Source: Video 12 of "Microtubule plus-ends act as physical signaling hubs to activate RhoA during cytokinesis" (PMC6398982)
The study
The authors use live TIRF microscopy, which images a thin layer next to the coverslip, on dividing Drosophila melanogaster S2 cells flattened on concanavalin A. They follow fluorescently tagged cytokinesis regulators and test what the kinases Aurora B and Polo contribute.

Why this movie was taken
It is one of the inhibitor wash-in experiments. The cell expresses Polo kinase tagged with EGFP, shown in greyscale as a single panel; there is no separate microtubule or DNA marker. After anaphase onset the medium was exchanged for medium with the Polo kinase inhibitor BI 2536 (1 µM in the methods), between 02:45 and 03:53 on the printed clock; a '+ BI 2536' label is seen in the later frame. Part of another cell is in view at lower right. The caption gives 15 s intervals after anaphase onset. The clock (min:s) runs from 00:00, given as anaphase onset in the matching figure, to 15:08. Scale bar 5 µm.

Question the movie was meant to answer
Does inhibiting Polo kinase activity during cytokinesis change where Polo-EGFP is found in the cell, or not?

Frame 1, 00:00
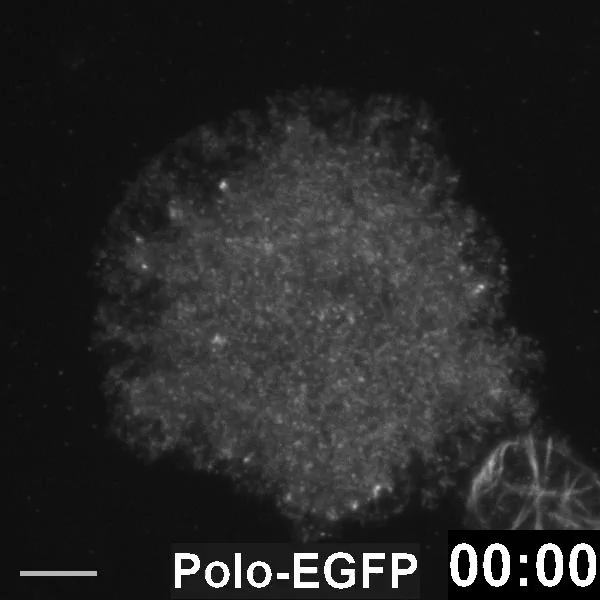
The dividing cell has just entered anaphase, and Polo has not yet marked a division plane at its basal cortex. Polo-EGFP forms a fine, grainy haze across the flattened cell, with no equatorial band, no filaments and no furrow. A few bright puncta lie mainly near the margin, and I can't identify them from this marker alone. TIRF reports only the layer near the coverslip, so Polo on chromosomes, centrosomes or the spindle interior could be missed.

In other work, Polo docks through its polo-box domain on phosphorylated partners. After anaphase onset it moves to midzone microtubules, where it helps centralspindlin recruit the RhoGEF Pebble (Ect2), leading to Rho activation and contractile ring assembly. Microtubules reaching the equatorial cortex can carry these regulators there.

BI 2536 blocks Polo's ATP site rather than its docking domain. Lost localization would suggest that kinase activity maintains Polo's docking sites; retention would suggest other kinases or partners hold it there.

The neighbouring cell offers a contrast: its Polo-EGFP lies along filaments that are probably microtubules. It is probably in interphase, when Drosophila Polo is known to bind microtubules through Map205. The dividing cell shows no such pattern in this layer.

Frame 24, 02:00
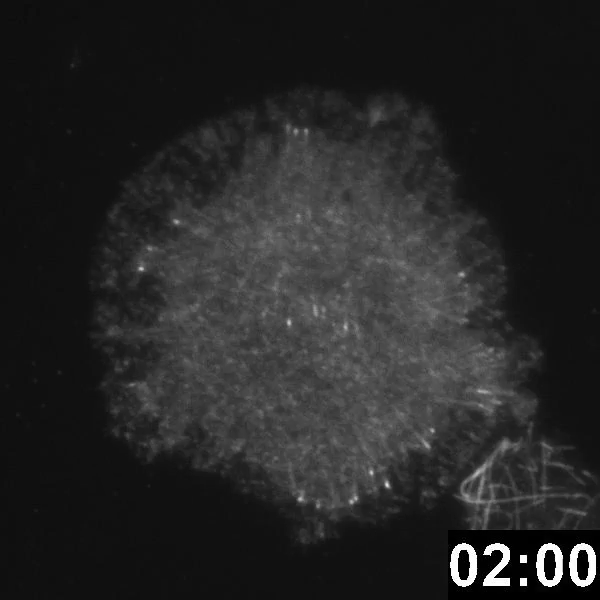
Polo is beginning to load onto microtubules in the dividing cell, about two minutes into anaphase and before any inhibitor. It reaches two places together. At the cell centre, Polo dots hold fixed positions from about 01:00, and by 02:00 they are a row of short parallel streaks spanning almost 4 µm, probably midzone bundles lying side by side. In earlier S2 cell work Polo reached the midzone about 2.5 minutes after anaphase onset (PMC1894651).

At the margin, faint radial marks from about 00:45 become clearer short streaks by 02:00, many with a bright spot at the outer end. The radial layout suggests astral microtubules, with Polo concentrated at or near their growing plus ends, though no tip marker confirms this. A slight focus shift could sharpen the streaks but would not by itself give them radial order.

Falling Cdk1 activity after anaphase onset probably lets Polo dock on microtubule-bound partners and frees the asters to grow towards the cortex. Polo-bearing tips still occur around several parts of the margin, so the midzone row marks a midplane before the cortex does: there is no cortical band or furrow. The neighbour's filaments rearrange but keep their Polo.

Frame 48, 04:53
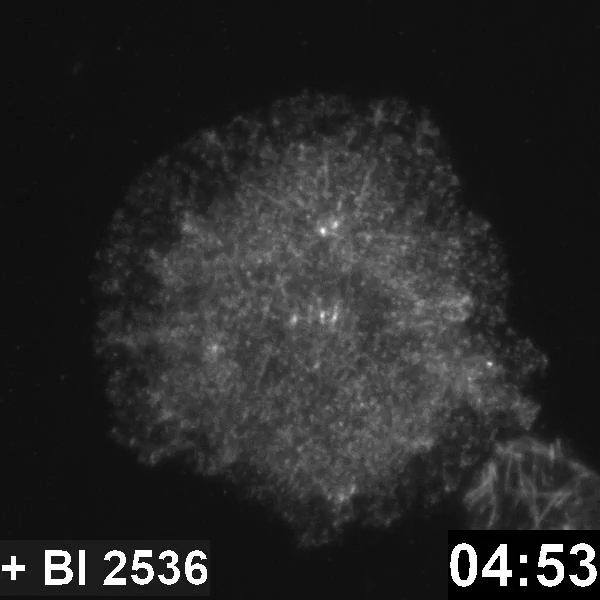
Within a minute of the inhibitor's appearance on the label, Polo is fading from the astral tips at the margin while strengthening at the midzone. Bright tips are still spread around the margin at 02:45; by 03:53 there are fewer, and at 04:53 only isolated ones remain. Tip loss could mean that Polo activity maintains its docking there, but tips may also shed Polo normally as anaphase proceeds, and the gap during the medium exchange hides the transition. The grainier look at 04:53 is partly focus, because the neighbour's filaments blur too.

The central streaks brighten and form a clear row across the cell centre, probably midzone bundles lying side by side, each parallel to the spindle axis. A bright pair of puncta lies along that axis about 6 µm away, present since 02:15, and filaments leave it at 04:08-04:23, so it is probably a spindle pole.

A second, dimmer focus with radiating filaments appears at 04:08-04:23 on the flank opposite the neighbour, beside a dim zone that may be chromatin. It could be the other pole, off the axis in this layer, or a separate microtubule array. Polo's microtubule binding therefore survives early exposure. Neither a cortical band nor a furrow has formed.

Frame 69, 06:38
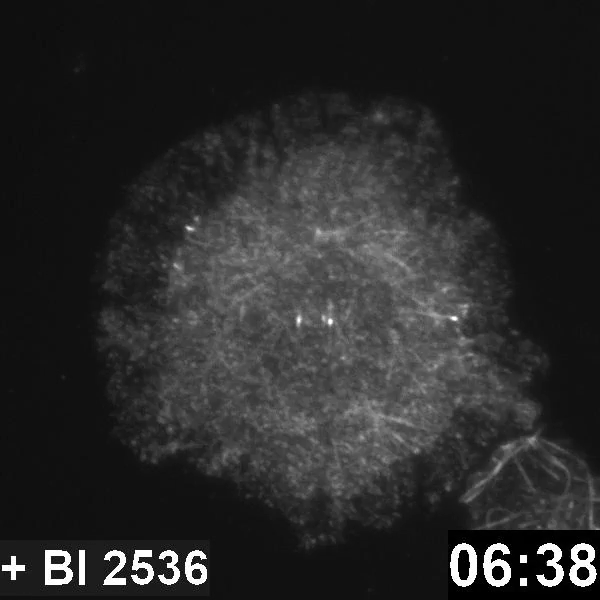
Polo can still load onto astral microtubule tips with BI 2536 present, so the fading at 04:53 was temporary, or partly focus, and not a lasting loss. From 05:08 bright tips reappear on both flanks, and at 06:38 one caps a filament that is level with the midzone. At 06:08 others lie farther toward the half nearer the neighbour. If the drug is acting, docking at these tips does not need continuous Polo activity; another kinase or lasting phosphorylation could supply the sites.

Polo also stays on the midzone, where the bundles draw together as they become fewer: the bright row spans about 2.6 µm at 04:53 and 2.1 µm at 06:38, against almost 4 µm at 02:00. Bundles may be merging sideways and concentrating Polo at their overlaps, though some may have left the TIRF layer.

Filaments radiating from the bright pair of puncta at 05:08-05:38 strengthen its reading as a spindle pole, and the second focus on the flank opposite the neighbour also carries filaments until about 05:38. By 06:38 the pair has become a faint bar, from Polo loss or movement out of the layer. There is still no continuous cortical band or furrow.

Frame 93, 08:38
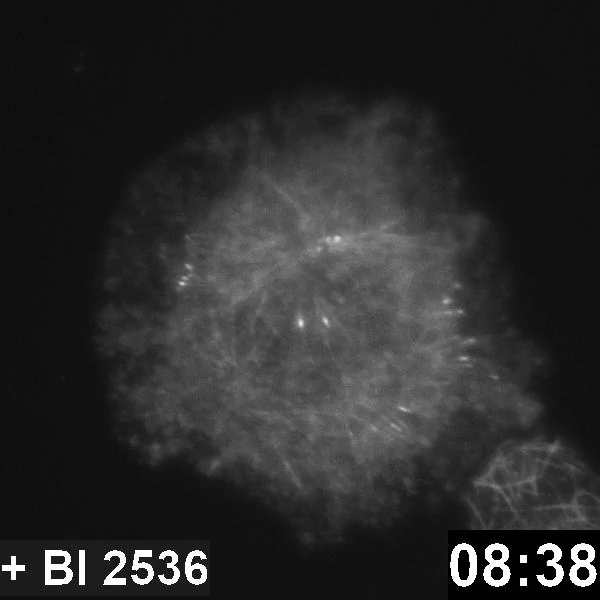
Polo is accumulating at microtubule tips on both flanks, despite several minutes in BI 2536. The scattered tips of 06:38 become small clusters by 07:08 that persist to 08:38. On the neighbour's flank tips lie within about 2 µm of the midzone's level, but the cluster on the opposite flank sits 2.5-4 µm poleward, around halfway to the presumed pole, so the bias to the division plane is loose. More tips also light up in the half nearer the neighbour. Individual tips shift and change, so the clusters are probably maintained by microtubule turnover and fresh docking.

The midzone keeps two compact Polo spots, now under 2 µm apart, consistent with retention at bundled overlaps that have drawn together. Bright puncta return at the presumed pole where filaments converge, so its earlier fading was not lasting Polo loss; deeper focus may contribute.

These sites evidently do not require continuous Polo activity, if the drug is effective. The bright cell body has drawn in by nearly 3 µm on the flank opposite the neighbour, with the tip cluster at its edge, but over a broad front while the thin attached rim stays put. That is not a furrow, and nothing here reports Rho activity.

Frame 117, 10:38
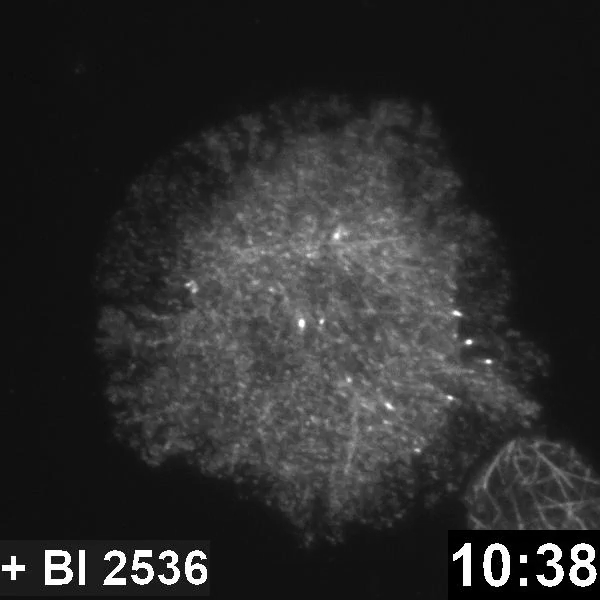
Polo is still held at microtubule tips and the midzone about seven minutes or more after BI 2536 was added, with some sites short-lived and others lasting. On the flank opposite the neighbour, several streaks gather into a compact cluster by 09:08 that stays bright to 10:23 and then weakens at 10:38, probably as tips disassemble or shed Polo. The other flank keeps a string of bright tips from midzone level into the half nearer the neighbour, and one spot just beyond midzone level holds its place from about 09:08. At 09:53 an outward-running filament ends close to a bright spot, supporting the tip reading.

One midzone spot stays bright while its partner stretches into a streak around 09:38 and then shrinks. They end only about 1.3 µm apart, so the bundles keep converging and lose or rearrange Polo unequally. At the presumed pole two puncta stand about 1.6 µm apart from 08:53, wider than the pair at 04:53. The finer grain from 10:08 is probably focus, since the neighbour's filaments sharpen too.

No continuous band or furrow has formed. Untreated cells of the same study indent beside their Polo-bearing tips on the same coating, so adhesion alone is a weak explanation; lost Rho signalling is a better one, though it is not visible here.

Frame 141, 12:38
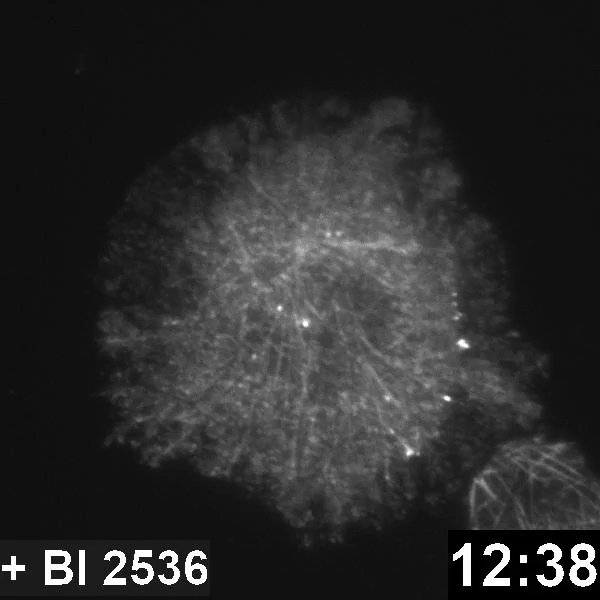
Polo still marks tips, the midzone and long microtubules some eight to nine minutes or more after BI 2536 was added, and the filaments are being reorganized. Long filaments are obvious at 11:38 when focus drifts deeper and remain clear at 12:38 after surface grain returns. Polo lay on shafts earlier too, so what changes is their layout: many now run from around the midzone into the half nearer the neighbour. In other Drosophila cells Map205-dependent Polo binding to microtubules intensifies at mitotic exit (PMC11682627), which could contribute, as could regrowth. Other filaments, including a thick bundle to one flank, leave the presumed pole. Some curve around a dim zone between pole and midzone, possibly daughter chromatin or a reforming nucleus.

A Polo punctum appears to leave the pole and pass along the edge of that dim zone, about 4 µm in two minutes, reaching midzone level by 12:38. It is missed at 12:08. It could be a centriole or cargo on a microtubule.

Polo's tip clusters are now lopsided: the flank opposite the neighbour has lost its cluster, while the other keeps bright sites, one nearly stationary throughout. At 12:38 one caps a long filament. The midzone pair becomes one bright spot after 11:23. There is still no continuous band or furrow.

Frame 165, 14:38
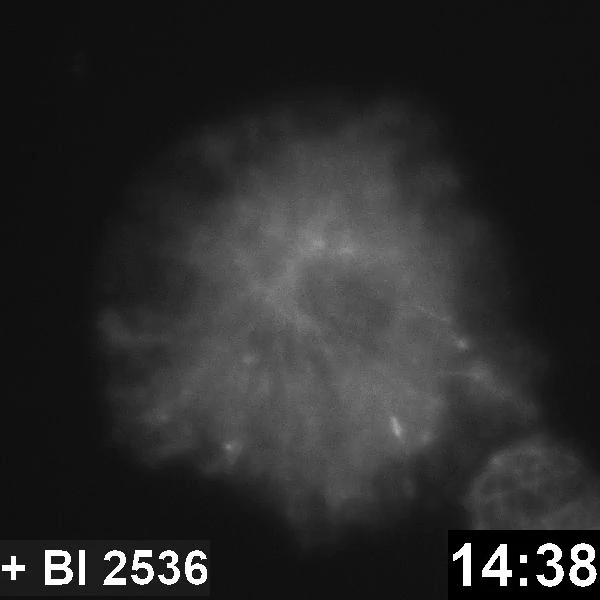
Polo still occupies microtubule tips and filaments in the dividing cell at 14:08, ten minutes or more into BI 2536. On the flank toward the neighbour, a row of short Polo streaks forms by 13:38-13:53, and by 14:08 long filaments run from near the midzone to a splayed group of bright tips. That layout fits microtubules converging on a shared cortical region as their ends turn over. A few tips also light up on the opposite flank at 13:38-13:53, but well into the half nearer the neighbour, so these are new sites and the earlier cluster there has not returned.

The midzone is down to one spot, which dims at 13:38 and is a short streak at 14:08, perhaps as the last bundle disassembles, though focus changes too. The presumed pole keeps its puncta beside the dim oval, whose exclusion of Polo supports a reforming nucleus, though there is no DNA marker.

The haze at 14:38 is lost focus, since the neighbour blurs too, and not Polo release; a few bright sites still show through. Still no furrow or continuous band: Polo's localization at tips outlasts inhibition, if the drug is acting.

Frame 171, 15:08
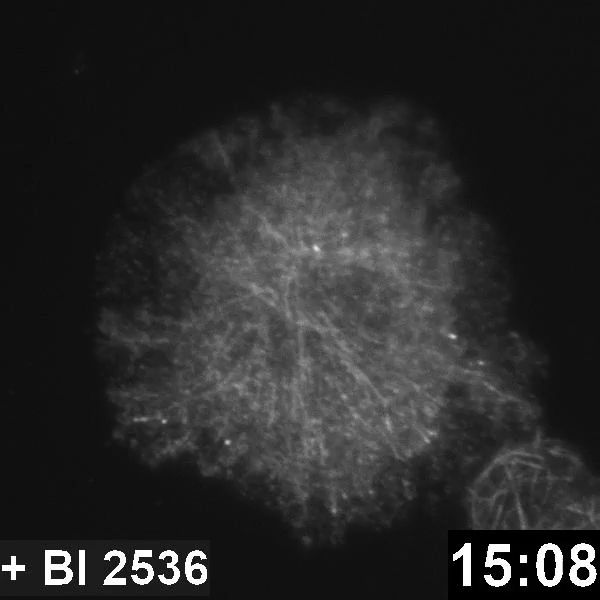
Polo is still docked on microtubules as the movie ends, at least 11 minutes after BI 2536 was added. The reappearance of its pattern as focus recovers confirms that the haze at 14:38 was not Polo release. At 14:53 several bright tips stand together on the flank toward the neighbour. By 15:08 only a couple remain bright and the streak farther along has dimmed, while a short Polo-bearing streak ends in a bright spot on the opposite flank. Tips are probably still turning over, although the focal plane is also changing.

Long filaments fan from beside the dim oval, offset from the bright punctum at the presumed pole and close to where a smaller punctum had travelled by 12:38. They may be organized from a second site there, or around a reforming nucleus. No distinct midzone spot is clear now: the row of 02:00 drew together, thinned to one spot and faded.

No furrow or continuous band formed. The attached outline is unchanged, although the brighter cell body has drawn in by about 4 µm on the flank opposite the neighbour without a local indentation. Polo's tip localization therefore appears not to need its sustained activity, assuming effective inhibition, which this movie alone doesn't verify. Midzone maintenance is less certain.

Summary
After anaphase onset, Polo is thought to dock through its polo-box domain on phosphorylated midzone and microtubule partners, helping centralspindlin and Pebble activate Rho. At 00:00 Polo-EGFP was a diffuse grain. By 02:00, before the drug, it had reached probable astral microtubule tips around the margin and a midzone row almost 4 µm wide. BI 2536 entered between 02:45 and 03:53. Tips were sparse at 04:53, while the midzone brightened. Tips returned from 05:08 and clustered on both flanks by 08:38. The midzone bundles drew together into two spots under 2 µm apart at 08:38, then one by 12:38, and none was distinct at 15:08. Polo also marked filaments from before the drug; from about 11:38 long ones ran toward the half nearer the neighbour. No furrow or continuous cortical band appeared in 15 minutes, though the bright cell body drew in broadly. Untreated cells of the same study contract beside such tips on the same coating, so lost Rho signalling is more likely than adhesion alone.

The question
Largely answered for the tips: inhibition did not abolish Polo's localization. Tips faded after drug addition, but new clusters formed by 08:38, and bright tips persist at 12:38 and, fewer, at 15:08, so Polo was newly recruited as well as retained. Polo's own activity is therefore not continuously needed for docking there. In the companion Aurora B inhibitor movie the tips vanish and filaments stay, which points to Aurora B upstream. With BI 2536 in another companion cell, the cortical Rho reporter fades, so the drug probably acts. The midzone is less clear: it held Polo for minutes in the drug, but narrowed and was lost, whereas an untreated cell keeps a broad row at 15 minutes. With one cell each, that could be a drug effect, cell variation or depth in the TIRF layer.

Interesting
1. Polo's midzone bundles converge sideways, from almost 4 µm at 02:00 to about 1.3 µm at 10:38. I am sure of the movement, not of its cause; narrowing began around the medium exchange. A tubulin marker, z-stacks and matched untreated cells would show whether Polo activity keeps the midzone broad.

2. Polo's tip clusters favour the flanks at 08:38 only loosely; one lies around halfway to the presumed pole. Equatorial microtubules may be more stable or carry more docking partners. I am moderately sure of the bias. Co-imaging EB1 and centralspindlin, with and without Aurora B inhibition, would test it.

3. A Polo punctum appears to leave the presumed pole after 10:38 and travel about 4 µm along the dim oval by 12:38; later filaments fan from near there. It could be a separating centriole that organizes microtubules, or cargo. Confidence is moderate for the movement and low for identity. A centriole marker, z-stacks and untreated controls would test this.

